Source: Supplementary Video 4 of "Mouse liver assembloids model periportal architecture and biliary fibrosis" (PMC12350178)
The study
The authors grow three-dimensional organoids from adult mouse hepatocytes (HepOrgs), combine them with bile duct cells and portal mesenchymal cells, and examine bile canaliculi, the fine channels between hepatocytes that carry bile, and liver disease features.

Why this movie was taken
It is one of several live tests of HepOrgs with fluorescent compounds. It films one bubbly/grape-like HepOrg at passage 2 in the co-culture medium (MM). The only signal shown is CMFDA (5 µM), which the authors use to assess the bile transporters BSEP and MRP2; it was added one frame after imaging began. Intensity is pseudo-coloured (Royal look-up table, bar at top left): black/dark blue is low, through green, yellow and red to white, the highest. Single panel, maximum-intensity projection, apparently from the light-sheet microscope described in the methods. The printed clock reads 36 min in the first usable frame and 702 min in the last. Scale bar 50 µm.

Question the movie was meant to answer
Where does CMFDA fluorescence appear in the organoid, and how does its distribution and brightness behave over time?

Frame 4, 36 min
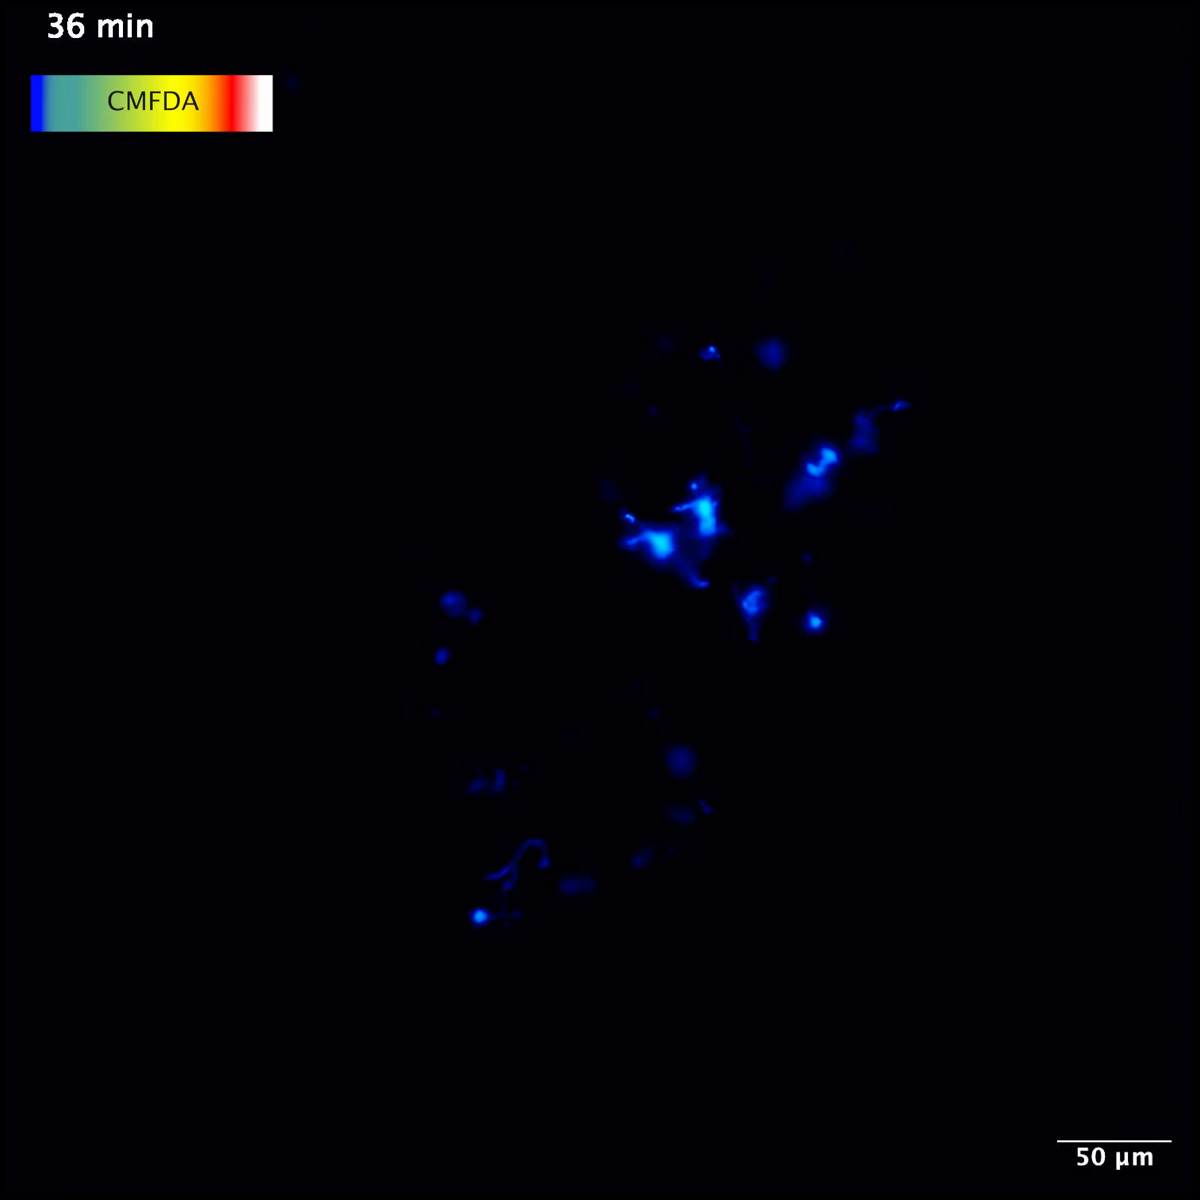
Hepatocytes in this organoid are polarised cells whose apical membranes, sealed by tight junctions, enclose bile canaliculi between neighbours. CMFDA tests the route from uptake to secretion: it diffuses into cells non-fluorescent, esterases release the fluorophore, and its chloromethyl group couples to glutathione. In hepatocytes generally, MRP2 is the main apical pump for such conjugates; BSEP mainly moves bile salts, although the authors use the dye to assess both. Working export should therefore concentrate fluorescence in the lumens, while poor export should leave it in the cytoplasm.

At 36 min, probably early after dye addition, the organoid already holds fluorescent product in a few separate sites, all in the low part of the scale. The strongest is a branched pair of patches with tapering arms, as expected where canaliculi meet between several hepatocytes. Elsewhere lie a thin, curved, tube-like segment about 30 µm long and scattered rounded spots, perhaps small or dilated lumens. Most cell bodies stay below the visible range, so the pattern suggests that some hepatocytes are already secreting into closed spaces. Without a membrane or apical marker, however, some patches could instead be individual dye-retaining or damaged cells. Whether these sites connect is not yet clear.

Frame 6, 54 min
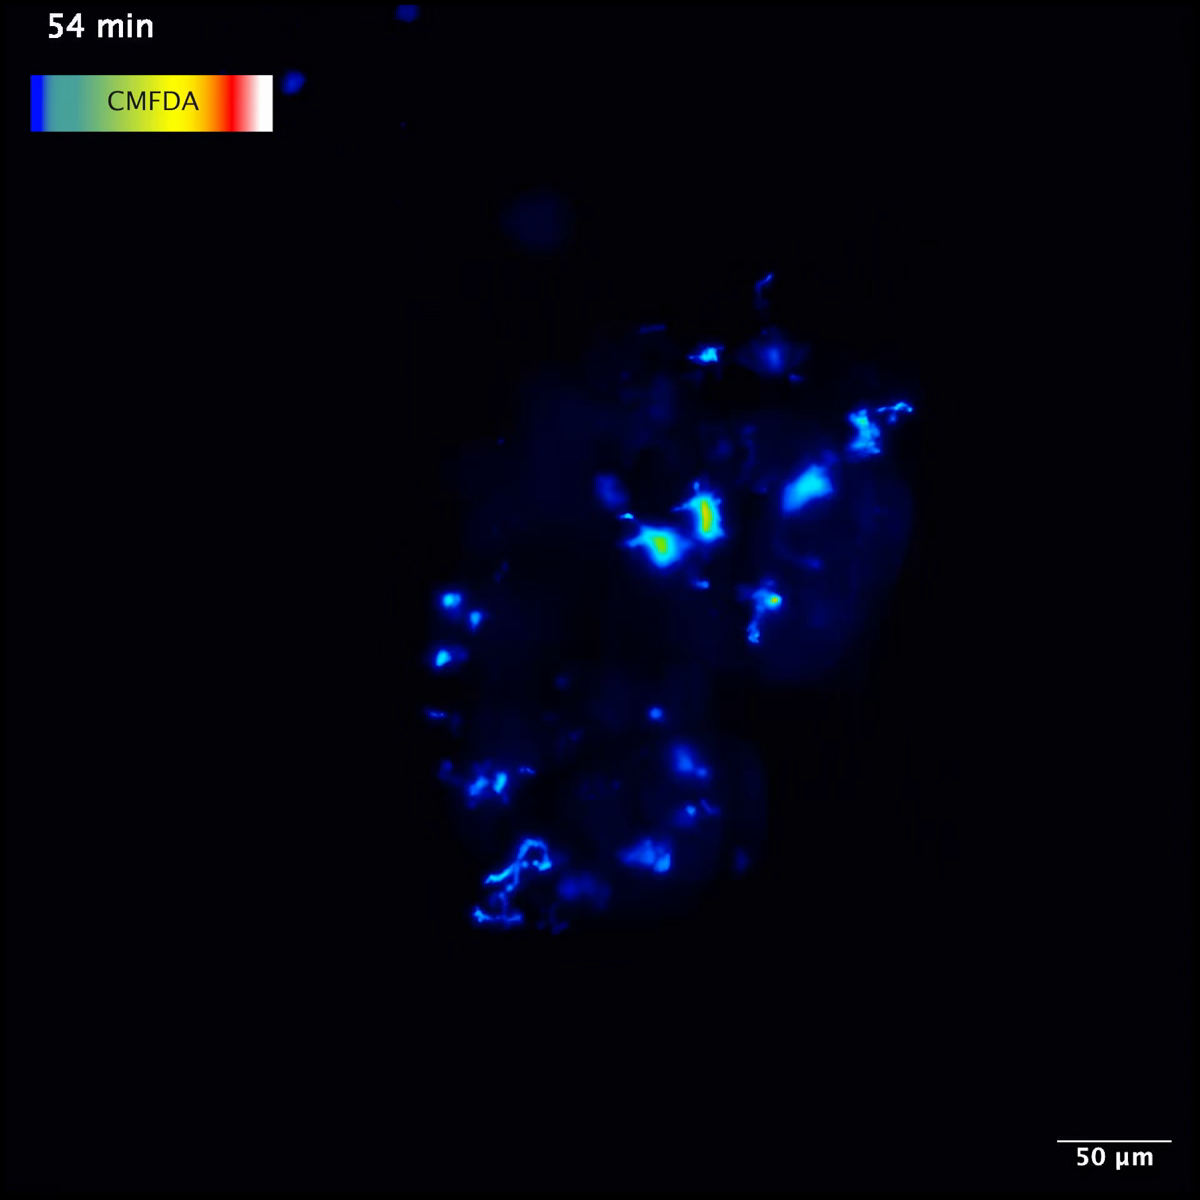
Hepatocytes across the organoid are now accumulating product, and they probably export it into canaliculi faster than it drains away. Over 18 min most of the original sites brighten in place: the central branched pair reaches the middle of the scale, and the curved tube and its side branches become more continuous. More short segments and spots appear around the lobes, so secretion is probably widespread but uneven. Cell bodies now form a faint haze outlining the rounded lobes, while the narrow sites stay much brighter. This contrast favours uptake and conjugation in the cytoplasm followed by apical concentration, probably by MRP2, and makes retention in a few damaged cells a weaker explanation for the branched sites.

Filling is not uniform. One patch beside the central pair changes from a small bright knot to a more evenly filled space, perhaps as dye spreads within a lumen. A nearby round spot disappears; emptying, movement or loss of a labelled cell could explain it. The sites still look largely separate.

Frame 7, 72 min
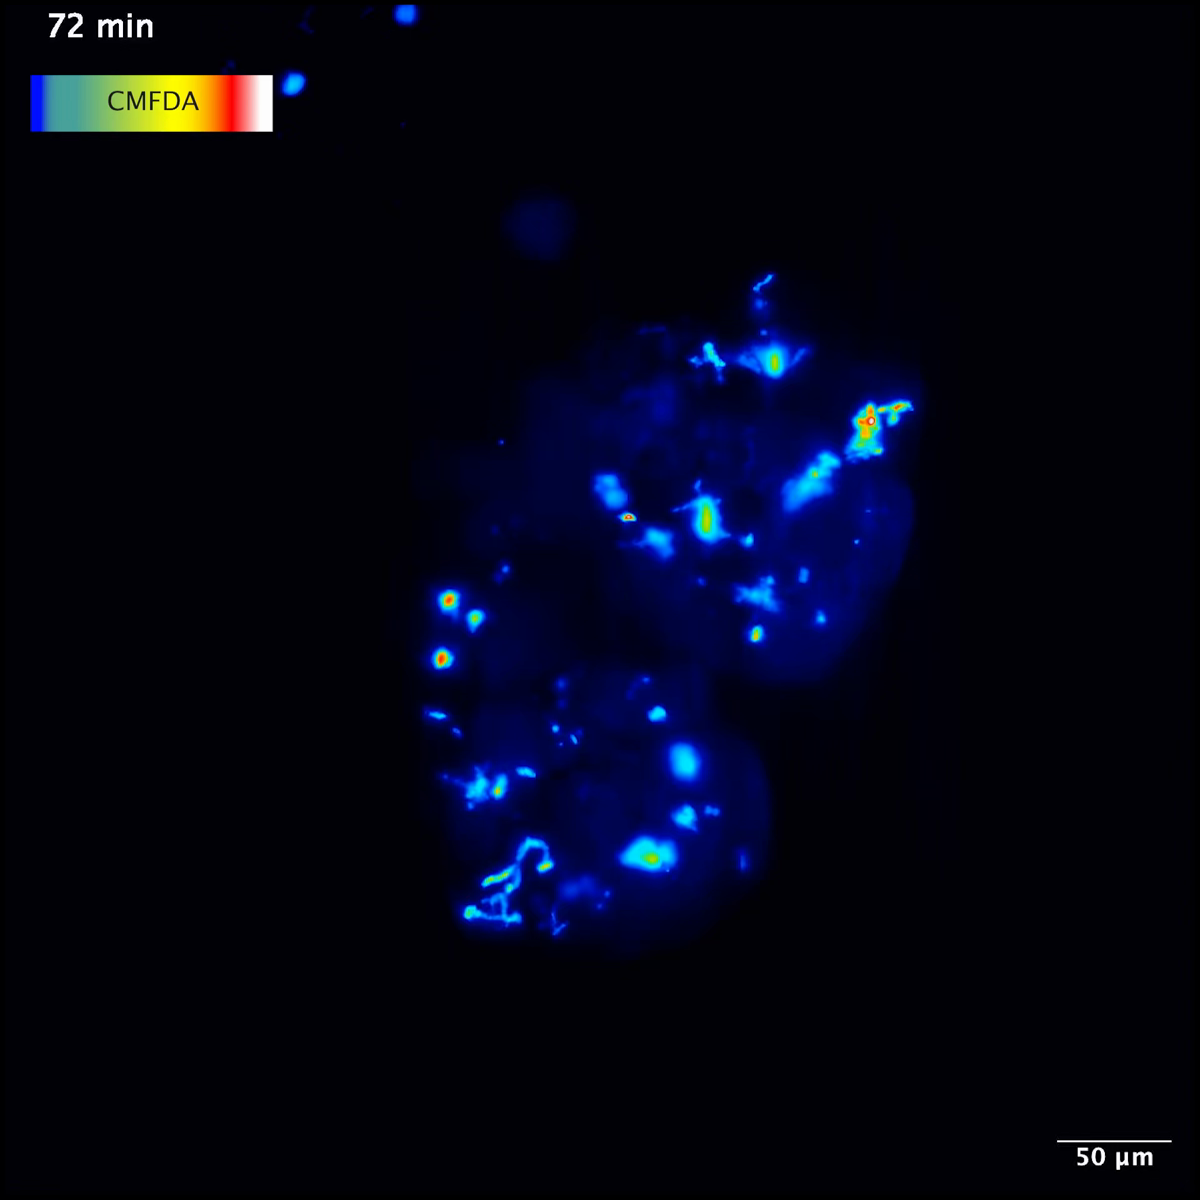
Secretion still outpaces drainage at most sites, but individual canalicular spaces now behave independently. The branched cluster at the organoid's outer edge climbs from low on the scale to its top, and the elongated patch beside it extends toward it, so the two may belong to one canalicular stretch, though a gap remains. In the lower lobe, patches and the curved tube also brighten. The cell-body haze is still faint beside the lumens, but within 18 min it roughly doubles on the upper lobe's inner side and at least triples in the lower lobe. Hepatocytes are therefore still loading and conjugating dye while they export it.

One of the central pair, however, fades and shrinks while its partner holds steady. That local loss argues against bleaching and against free exchange between them; the lumen probably emptied, by contraction, leakage or outflow. A tiny neighbouring spot brightens sharply, but transfer into it is only a guess.

Three compact spots along the opposite margin also intensify. Isolated round bodies outside the organoid do too, probably by retaining dye, so roundish spots alone cannot be counted as lumens.

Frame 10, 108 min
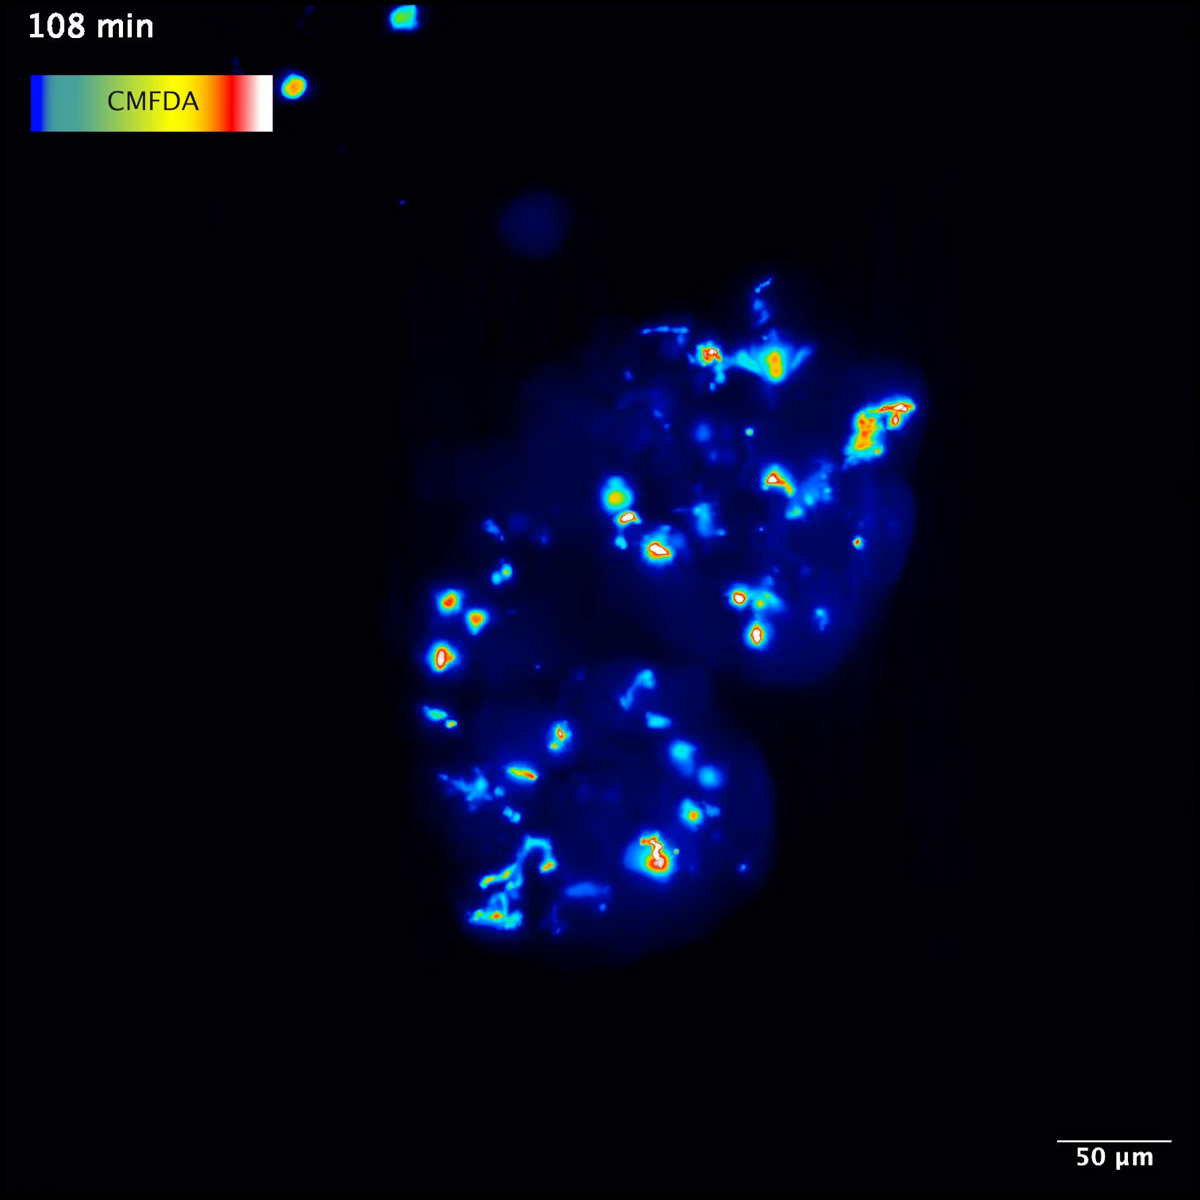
Individual canaliculi now appear to fill and empty repeatedly while secretion continues across the organoid. The elongated space beside the outer-edge cluster rises to the top of the scale by 90 min, then by 108 min is reduced to dim remnants with a small, very bright focus at its inner end. The central pair swaps roles: the branched lumen that had held steady fades by 90 min, and its previously dim partner later saturates. Refilling shows that the loss of signal there did not mean lasting failure of export.

Actomyosin-driven contraction, known in cultured hepatocytes, could expel the contents. Pressure-driven leakage or a brief opening between lumens could also do it, and sampling every 18 min cannot separate these. In the lower lobe, a rounded space brightens, then becomes two dimmer ones, perhaps by constriction.

The cell-body haze stays low, so export probably keeps pace with conjugation. Some new saturated compact spots may still be dye-retaining cells, since the bodies outside brighten too.

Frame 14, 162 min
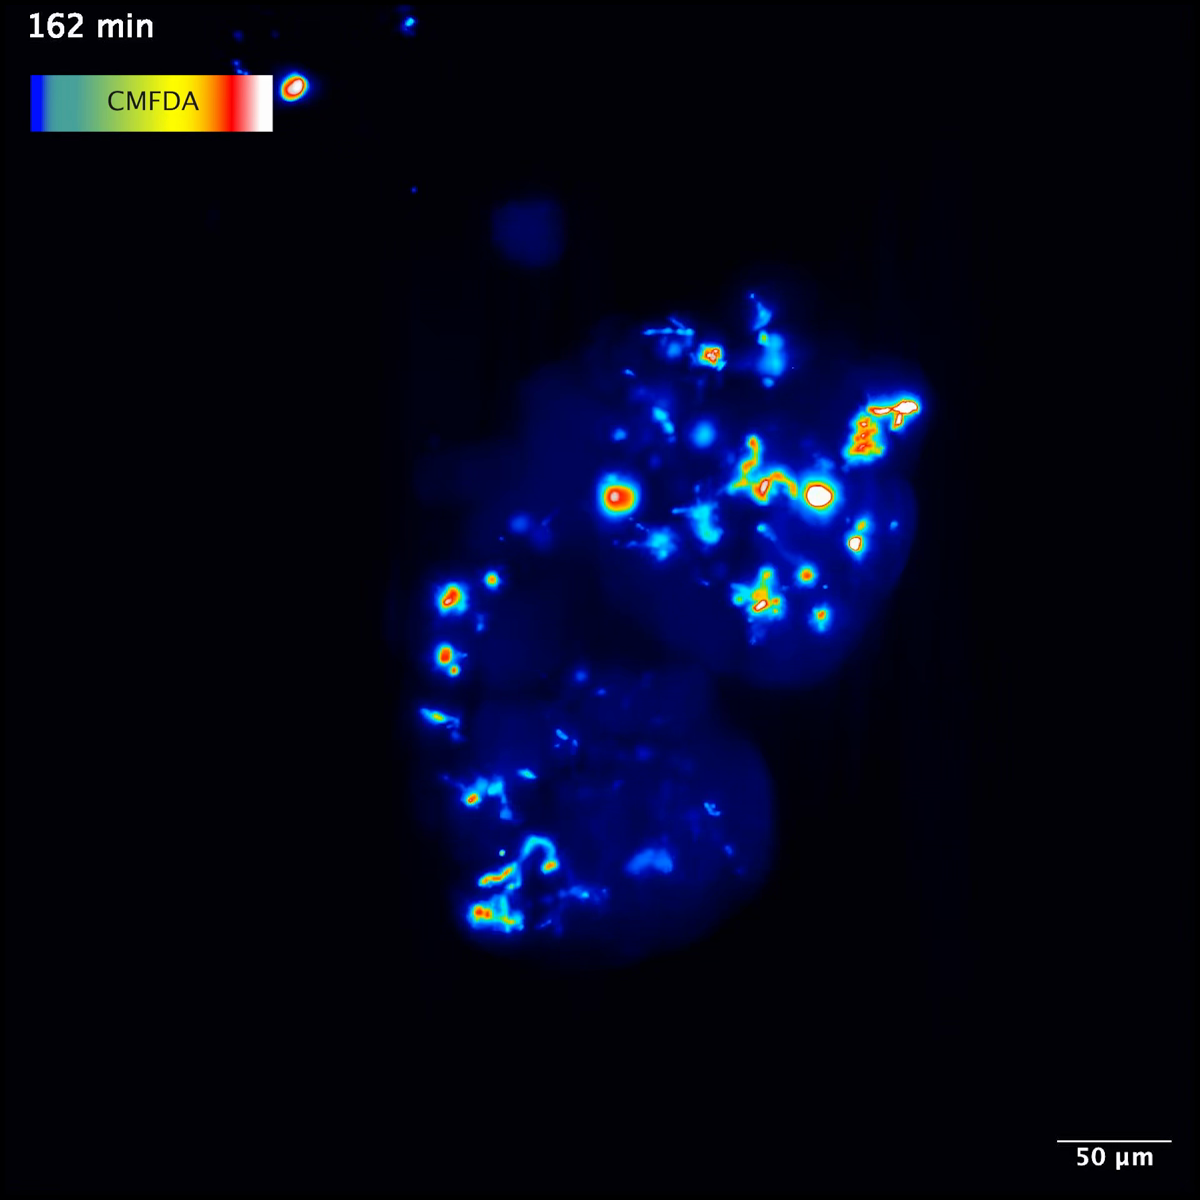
The two lobes now diverge: the lower one loses much of its lumenal dye while the upper one keeps filling. The arc of sites along the lower lobe's outer side fades mostly by 126 min, and its large saturated lumen falls to a faint patch by 144 min. The curved tube network dims too but refills by 162 min, so export there persists. Cell-body haze does not visibly rise as these sites empty, which argues against blocked export and favours release through contraction, leakage or outflow, perhaps along shared channels.

In the upper lobe, a branched stretch extends and saturates at 144 min, nearly reaching a round neighbour. By 162 min the branch has partly drained while the neighbour is larger and saturated, so contents may have passed between them, though independent filling is possible. The round inner site brightens steadily without emptying, perhaps a closed, dilating lumen or a dye-retaining cell. Bodies outside the organoid also brighten or fade, so fading alone does not identify a lumen.

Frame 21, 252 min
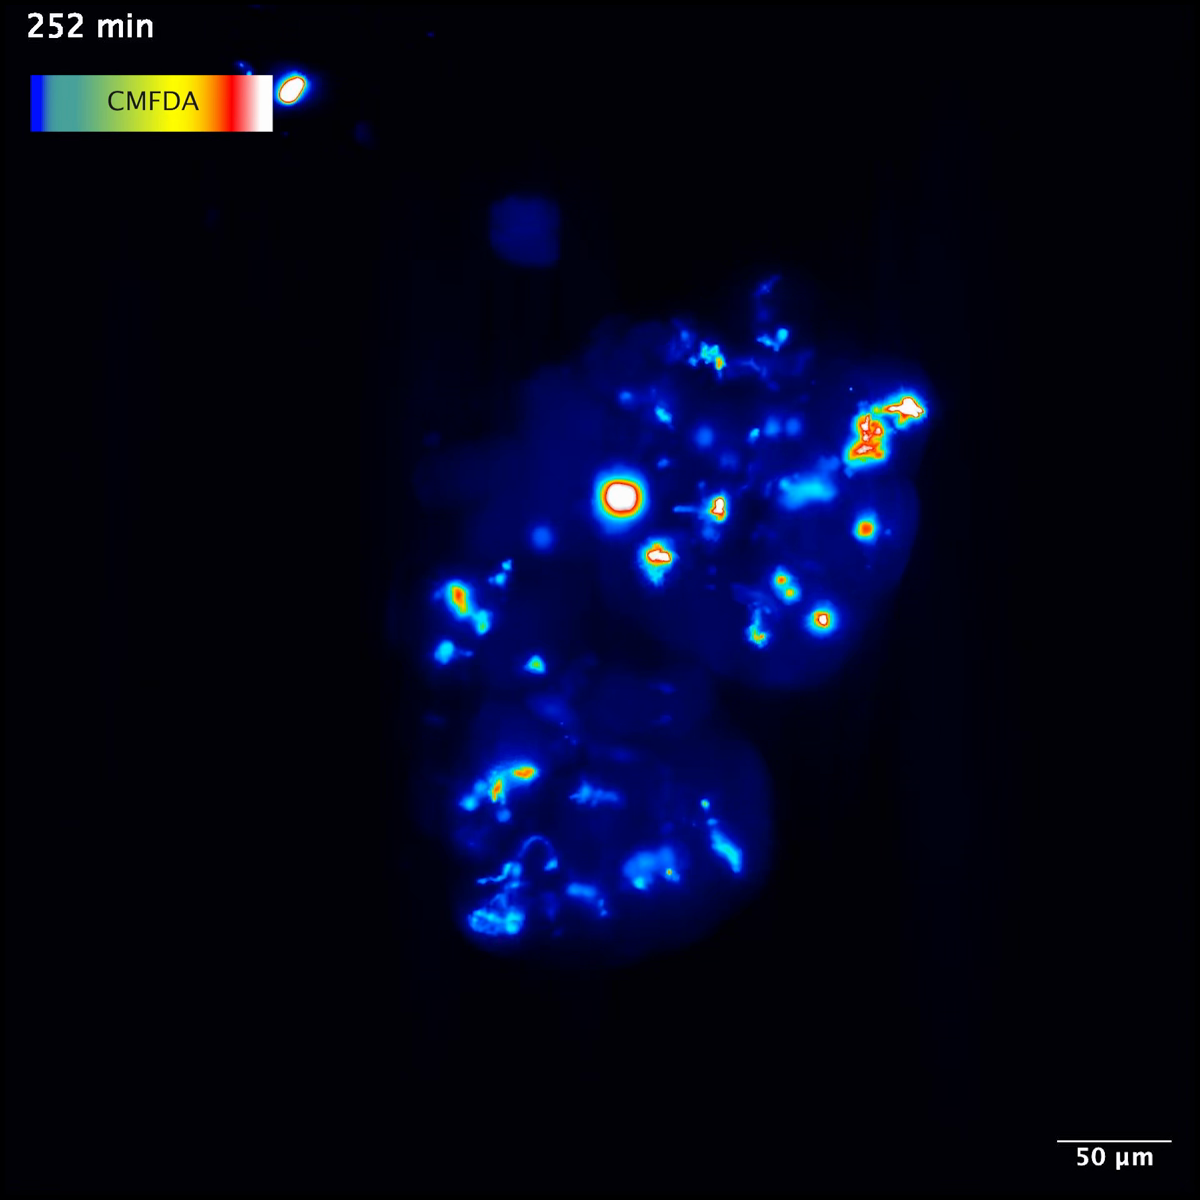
The upper lobe's large rounded lumen now appears to release its contents into neighbouring spaces. At 162 min it is compact and saturated. By 180 min it has become a broader, dimmer patch reaching toward the outer-edge cluster, and a curved channel lights up on its inner side. The channel fades by 216 min and the patch dims, brightens briefly at 234 and is only diffuse by 252. This sequence fits contraction or rupture of a junctional seal opening a shared canalicular path better than loss of secretion. The adjoining branched stretch dims as well, which is consistent with these spaces being connected, though the final outlet is unseen.

Other sites stay on their own schedules. The outer-edge cluster remains full, and two inner sites that faded have refilled to saturation as compact foci by 252 min, so export continues. The lower lobe's broad lumen peaks near 234 min, then falls, while the tube network thins. The steadily brightening round inner site saturates and keeps widening without emptying so far; it is probably a sealed lumen, but a dye-retaining cell remains possible. Cell-body haze stays faint in the lower lobe, where it has stopped rising, but creeps up on the lumen-poor inner side of the upper lobe, so some dye may be held in those cells.

